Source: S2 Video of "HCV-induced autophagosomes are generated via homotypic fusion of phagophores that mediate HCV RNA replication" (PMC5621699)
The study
The authors use human hepatoma cells (Huh7 and derivatives), with or without HCV, to ask where phagophores (early autophagic membranes) come from and how they become autophagosomes, with nutrient starvation as the comparison stimulus.

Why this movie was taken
It is the starvation control, without HCV, for a matching movie of HCV replicon cells. Live Huh7 cells stably expressing GFP-LC3 (green, autophagosome marker) were transfected with mCherry-ATG5 (red, phagophore marker) for 2 days and stained with ER Tracker Blue (blue, endoplasmic reticulum) for 40 min before imaging. Red and green overlap looks yellow; red and blue overlap looks magenta. Cells were starved for 1 hour and observed for 10 min, one image every 2 min; a clock is printed in the frame. The file has 72 frames, more than the stated number of time points, so some may be repeats or blends. Single merged panel; no scale bar seen.

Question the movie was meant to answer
How do the ATG5 and LC3 signals change over time relative to each other and to the ER in starved cells, and on what time scale?

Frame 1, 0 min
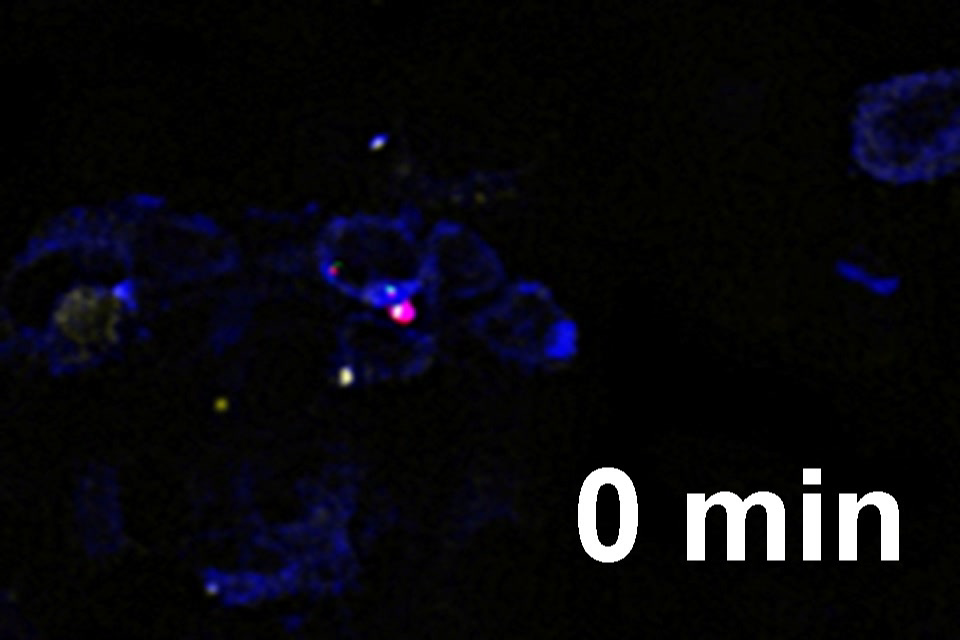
These Huh7 hepatoma cells are being pushed by starvation to make autophagosomes. In general, nutrient loss quiets mTORC1 and frees the ULK1 and PI3-kinase complexes to start phagophores, often on PI3P-rich ER subdomains. ATG5, joined to ATG12 and bound to ATG16L1, sits on the growing membrane and directs LC3 lipidation there. ATG5 mostly leaves around closure, while LC3 persists on the finished autophagosome. A site should therefore pass from ATG5 alone, through ATG5 with LC3, to LC3 alone; the movie asks how fast this happens, and whether it happens on the ER, without HCV.

At clock zero, presumably after the hour of starvation, autophagic structures already exist and appear to be at different stages. ER Tracker outlines a cluster of cells, probably as perinuclear ER around unstained nuclei. Beside a dense ER patch in the central cells, a large ATG5 focus overlaps ER signal and has LC3 over only part of it, consistent with a phagophore beginning to acquire LC3. A small ATG5 dot on the nearby ER rim has LC3 right next to it. Other puncta carry both markers, one without detectable ER. The broad, dim two-marker patch in the left cell could be autofluorescence or aggregated protein. One frame cannot give the order of these states, and overlap at this resolution does not prove membrane continuity.

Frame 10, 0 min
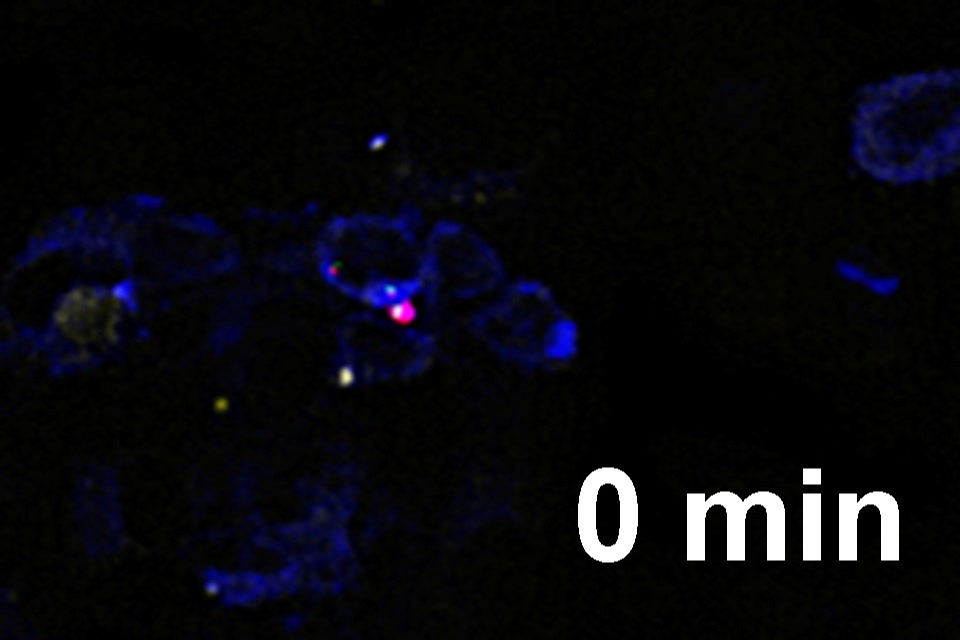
The cells show no new step in autophagosome formation here: the ATG5 foci, their LC3 partners and the surrounding ER keep the same positions and relative signals. The clock still reads 0 min, so this is almost certainly the same time point held on screen. The lack of change therefore cannot be read as stable phagophores, or as ATG5 staying on the membrane for any measured time.

The large ATG5 focus against the dense ER patch, with LC3 over only part of it, and the small ATG5 dot with LC3 beside it on the ER rim remain the sites to follow. If they are growing phagophores, the next time point, 2 minutes later, could show LC3 spreading or ATG5 leaving. In other starved mammalian cells, a phagophore typically forms and closes within roughly 5 to 10 minutes, so 2-minute sampling should catch only a few stages of each one.

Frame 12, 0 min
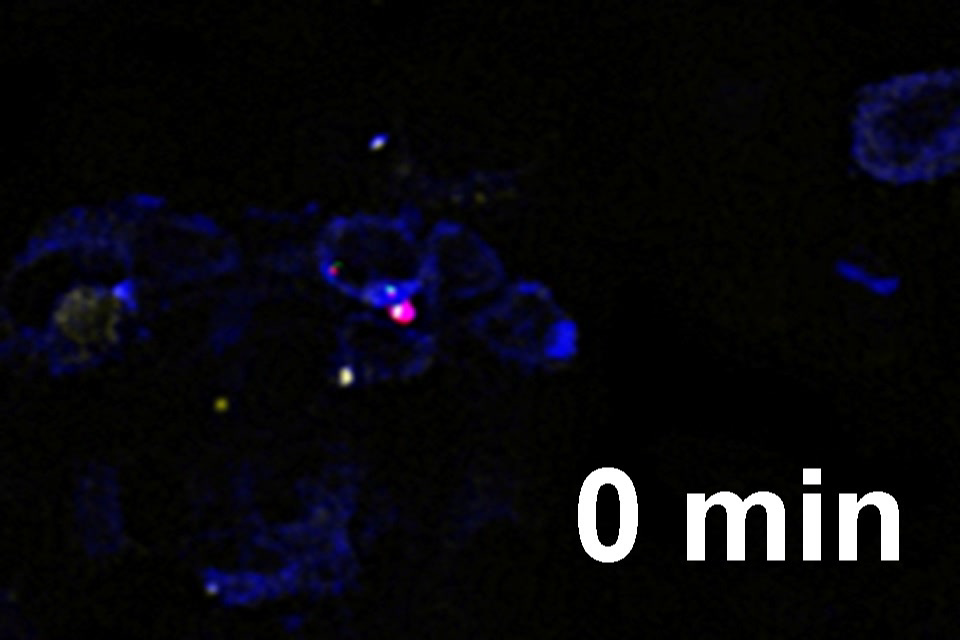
The cells again show no progress in autophagosome formation. Every ATG5 and LC3 focus keeps its place and relative signal, and the clock is still at 0 min, so this is the same time point and says nothing about how long either protein stays on the membrane.

One structure not singled out earlier deserves following: inside the dense ER patch of the central cell, a small punctum shows LC3 and ATG5 at similar brightness, both over ER Tracker, but with their peaks slightly apart and only about half of each area shared. It could be a young phagophore with LC3 being conjugated beside its ATG5, or two small membranes lying side by side. One snapshot cannot place it before or after the large, ATG5-rich focus next to it. That large focus might also be partly clumped, overexpressed mCherry-ATG5, which would be less likely to lose ATG5 over the next minutes.

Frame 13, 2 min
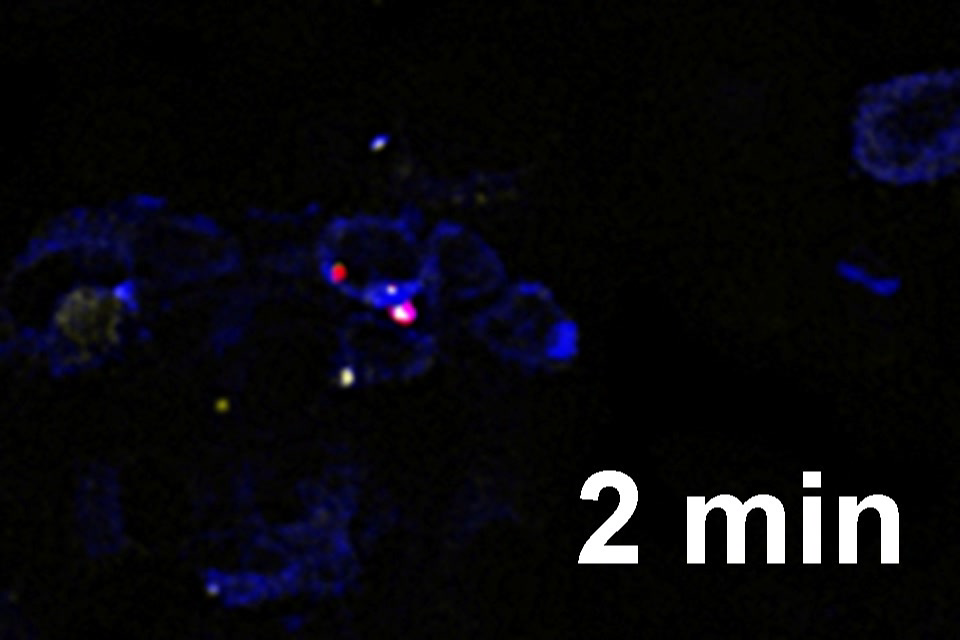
Starvation is driving fresh ATG5 recruitment at the ER in the central cell. The small ATG5 dot on its ER rim has become a focus more than three times larger in area, with about five times the signal, within 2 minutes, and now reaches off the ER rim. The LC3 beside it is still the same thin, faint crescent, and ATG5 has filled the space along its inner side. ATG12–ATG5–ATG16L1 is probably accumulating on a phagophore before much lipidated LC3 builds up there.

The sites do not advance in the same way. In the dense ER patch, ATG5 rises by roughly 40% and comes to lie on the LC3 punctum, whose own signal is unchanged. At the large focus, ATG5 holds steady while LC3 rises by about two thirds and spreads from a quarter to a third of the ATG5 area, as continued LC3 lipidation would give. Everything around these sites repeats the 0 min picture, down to the background grain, so it cannot be used to rule out movement in depth.

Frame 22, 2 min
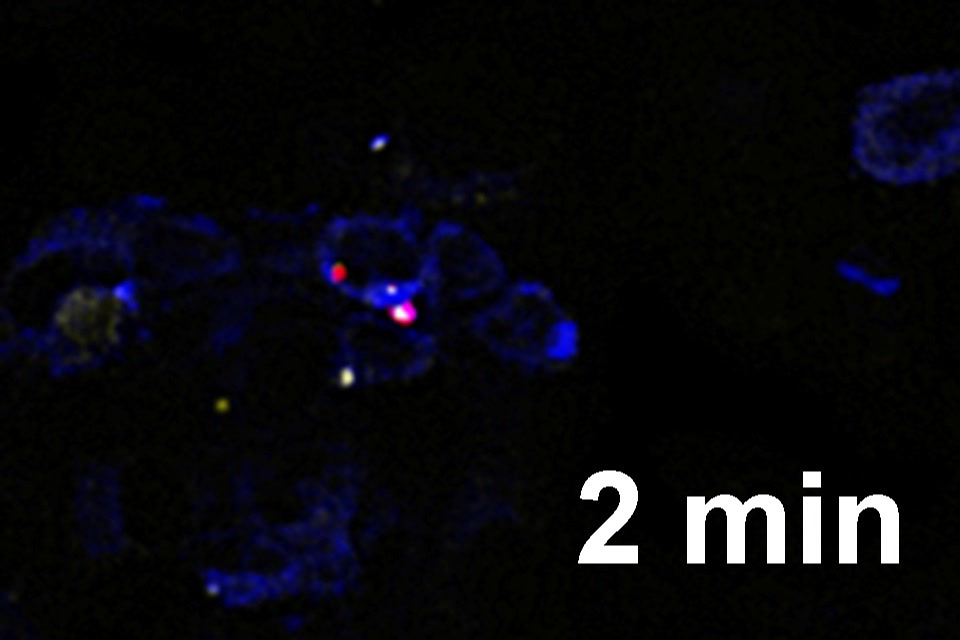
The cells take no new step in autophagosome formation here. The clock still reads 2 min, and every ATG5 and LC3 focus and the ER around it are unchanged, so this is the same time point held on screen and adds nothing about how long ATG5 stays on a membrane.

The held view shows how the rim site is arranged. The faint LC3 crescent borders one side of the enlarged ATG5 focus, so ATG5 could be building up next to a small LC3-positive membrane, as expected of a young phagophore whose LC3 lipidation is just starting. The crescent was already there at 0 min, before ATG5 filled the space beside it, so it is not simply the new ATG5 focus seen through misaligned channels. If the site is a phagophore, LC3 should spread over the ATG5 focus in the next time points; an overexpressed mCherry-ATG5 clump would probably stay LC3-poor.

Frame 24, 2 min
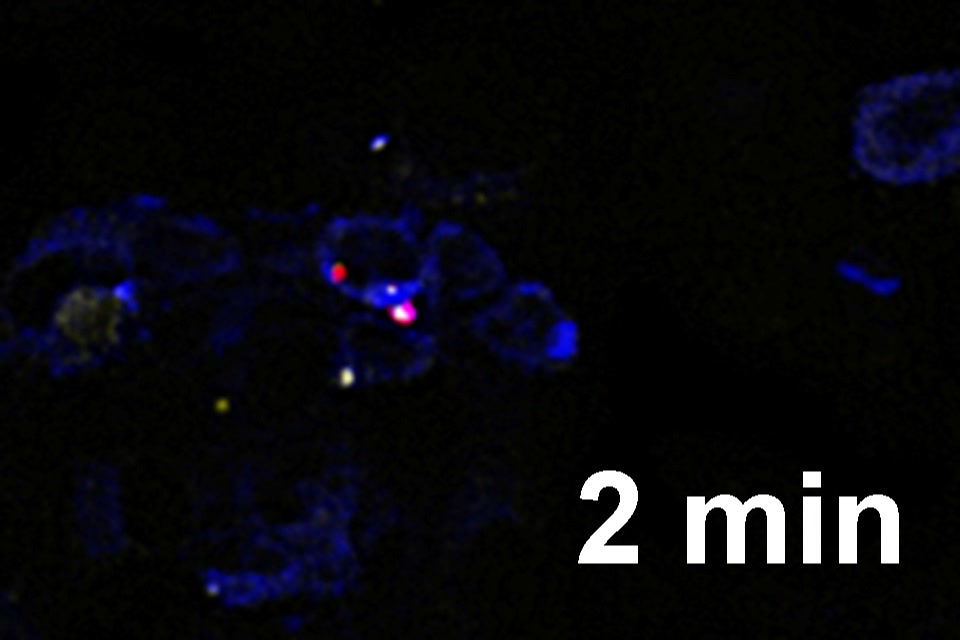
The cells show no further step in autophagosome formation. The clock still reads 2 min and the ATG5, LC3 and ER signals are unchanged, so this is the same time point and gives no measure of how long ATG5 stays on a membrane.

Taken together, the foci at this time point include an LC3-poor ATG5 site on the ER rim, the large ER-associated ATG5 focus with LC3 over part of it, and puncta carrying both markers, with or without ER signal. No clear LC3-only punctum stands out, so the final stage, a closed autophagosome that has shed ATG5, is not evident here. Overexpressed mCherry-ATG5 might linger and hide that stage, or such vesicles might be out of focus. The isolated two-marker dot without ER could be an autophagosome that has left the ER, but equally an autofluorescent lysosome; later loss of ATG5 with LC3 retained would favour the first.

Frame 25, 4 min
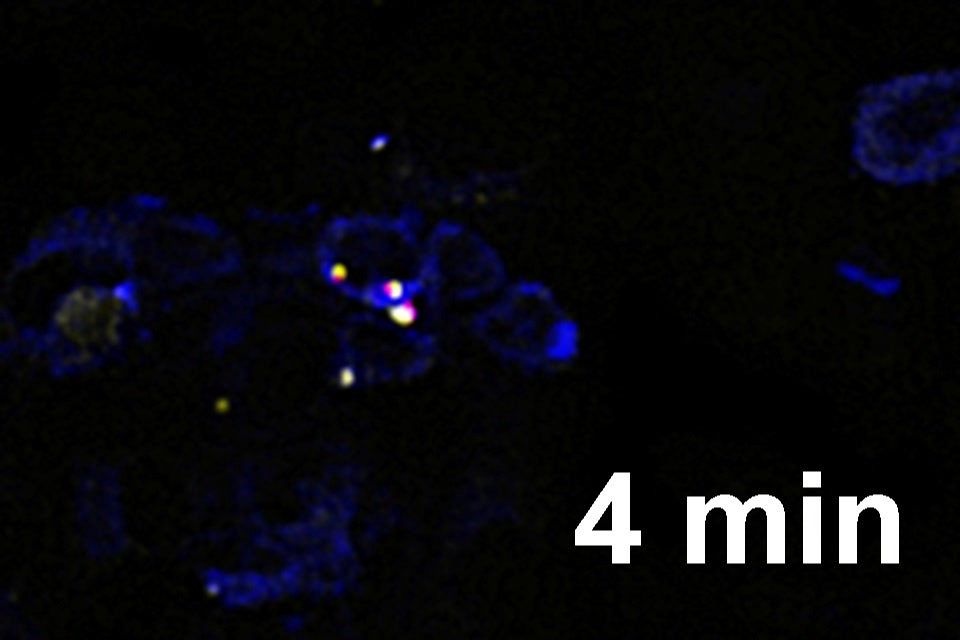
The cells are now loading LC3 onto the ER-associated ATG5 sites. The focus on the ER rim, nearly all ATG5 at 2 min, carries LC3 over about three quarters of its area, leaving an LC3-poor edge, while its ATG5 signal has not changed. This is the spread expected of a phagophore, and it weakens the idea of an inert mCherry-ATG5 clump. ATG12–ATG5–ATG16L1 is probably directing LC3 lipidation there, with LC3 building up within about 2 minutes of the ATG5 rise.

The punctum inside the dense ER patch has gained about fivefold in both markers, with an ATG5-rich side lacking LC3, so it looks like a growing phagophore. LC3 also covers more than three quarters of the large focus below, up from a third. LC3 rises at the rim and large sites without any rise in ATG5, which argues against a simple move into focus there, although LC3 vesicles could have docked. The puncta elsewhere cannot serve as a control, because everything around these sites repeats the earlier picture down to its grain. ATG5 remains at all three sites, so none has visibly reached the LC3-only stage.

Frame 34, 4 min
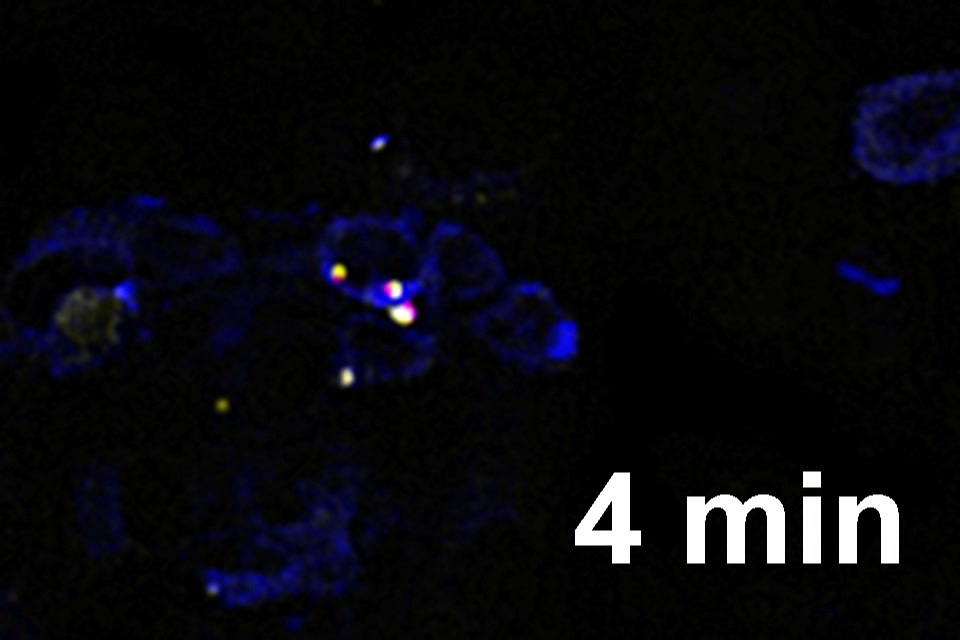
The cells take no further step in autophagosome formation here. The clock still reads 4 min and the ATG5, LC3 and ER signals hold unchanged, so this is the same time point and says nothing about how long ATG5 stays once LC3 has arrived.

The held view strengthens one reading. The LC3-poor, ATG5-rich edge points in a different direction at each of the three central-cell sites, whereas a simple shift between channels would displace ATG5 the same way everywhere. The edges are therefore more likely to be real, perhaps phagophore regions not yet loaded with LC3 or adjoining ATG5 membranes, though movement between channel exposures could also contribute.

The sites also differ in their relation to the ER. LC3 and ATG5 overlap ER signal at the dense patch and in most of the large focus, but the rim focus mainly abuts the ER, as a phagophore held beside an ER membrane might.

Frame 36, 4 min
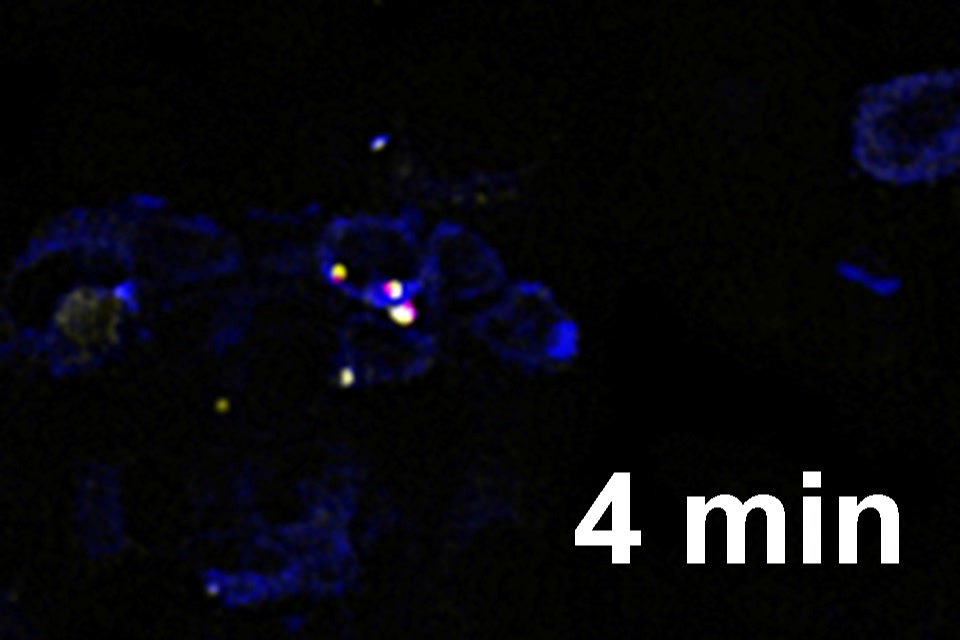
The cells make no further progress in autophagosome formation here. The clock still reads 4 min, and the ATG5, LC3 and ER signals are unchanged, so this is the same time point and adds nothing about how fast ATG5 leaves.

Across the three real time points so far, the rim focus and the punctum in the dense ER patch gained marker within 2-minute steps, and the large focus gained LC3 on steady ATG5. The isolated dot without ER signal shows both markers with no change from 0 to 4 min, but the background around it repeats the same grain too, so its steadiness cannot separate an autophagosome from an autofluorescent lysosome or lingering overexpressed ATG5. The rim focus is the better test of ATG5 release: if its membrane is nearing closure, ATG5 should drop there while LC3 stays.

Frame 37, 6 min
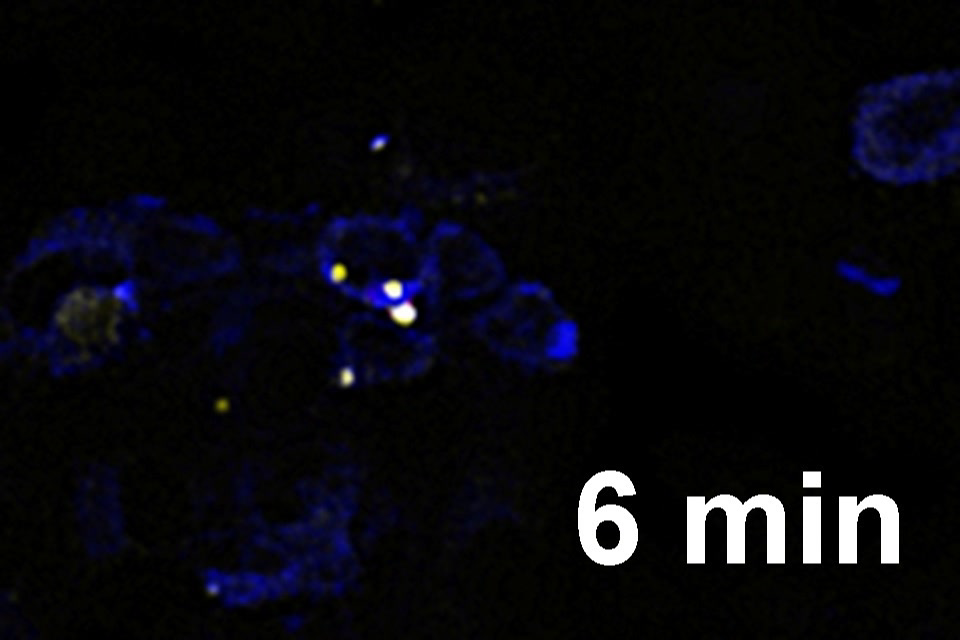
The ER-associated sites in the central cell have moved to near-complete overlap of LC3 with ATG5, probably because LC3 lipidation has reached the parts of each membrane that had only ATG5 2 minutes ago. The rim focus and the punctum in the dense ER patch have lost their LC3-poor edges. LC3 now fills most of the former ATG5-rich side of the large focus, leaving only a faint ATG5 fringe by the ER.

At the rim focus, the passage from mostly ATG5 to full overlap took about 4 minutes (2 to 6 min). ATG5 is unchanged in place and shape at all three sites, so the edges vanished because LC3 filled them, not because ATG5 was trimmed. The release I anticipated at the rim has not happened and closure is not shown. The sites still touch or overlap ER, with no visible detachment.

Total LC3 signal also rises, by roughly a quarter to nearly a half at each site, so better alignment between channel exposures alone would not explain the overlap. LC3 now has almost exactly the outline of ATG5 at the rim and patch.

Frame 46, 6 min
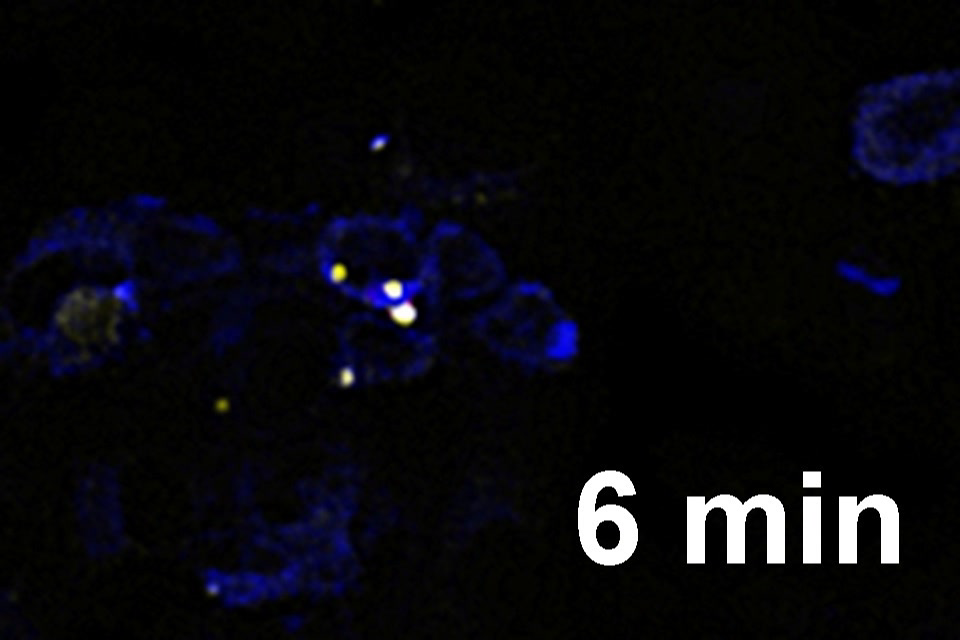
The cells take no further step in autophagosome formation here. The clock still reads 6 min and the ATG5, LC3 and ER signals are unchanged, so this is the same time point and adds nothing about how long ATG5 stays after LC3 has spread.

The held view shows a weak ATG5 haze over one side of the dense ER patch, beside the bright punctum. It has been equally faint at every time point since 0 min, and earlier carried similarly faint LC3, so it does not show ATG5 gathering for another phagophore; diffuse or out-of-focus signal is more likely.

The punctum in the patch and the large focus below it are partly saturated in ATG5 and LC3, so a modest loss of ATG5 from them could go unseen. The rim focus is much less saturated and its ATG5 has stayed constant since 2 min, so it remains the clearest place to look for ATG5 release.

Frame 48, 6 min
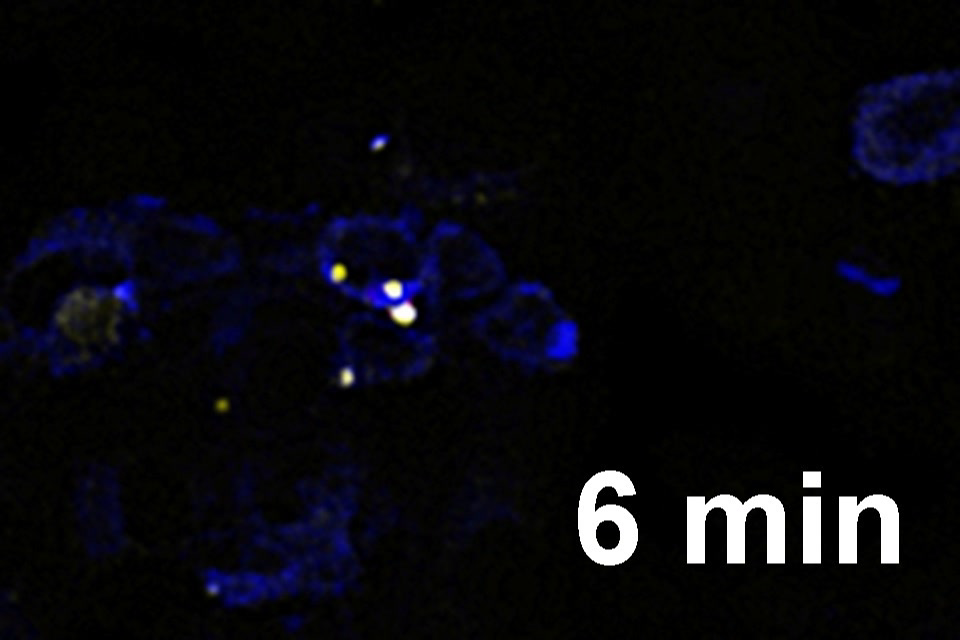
The cells take no further step in autophagosome formation here. The clock still reads 6 min and the ATG5, LC3 and ER signals are unchanged, so this is the same time point and adds nothing about when ATG5 leaves.

The isolated dot without ER signal still carries both markers at 6 min, but as its surroundings repeat the same picture, that does not tell a lysosome from an autophagosome. The rim focus is more informative: its ATG5 rose first and LC3 caught up, an order that fixed autofluorescence would not produce. So far, the movie supports LC3 joining ATG5 beside the ER within about 4 minutes, but not yet ATG5 release or separation from the ER.

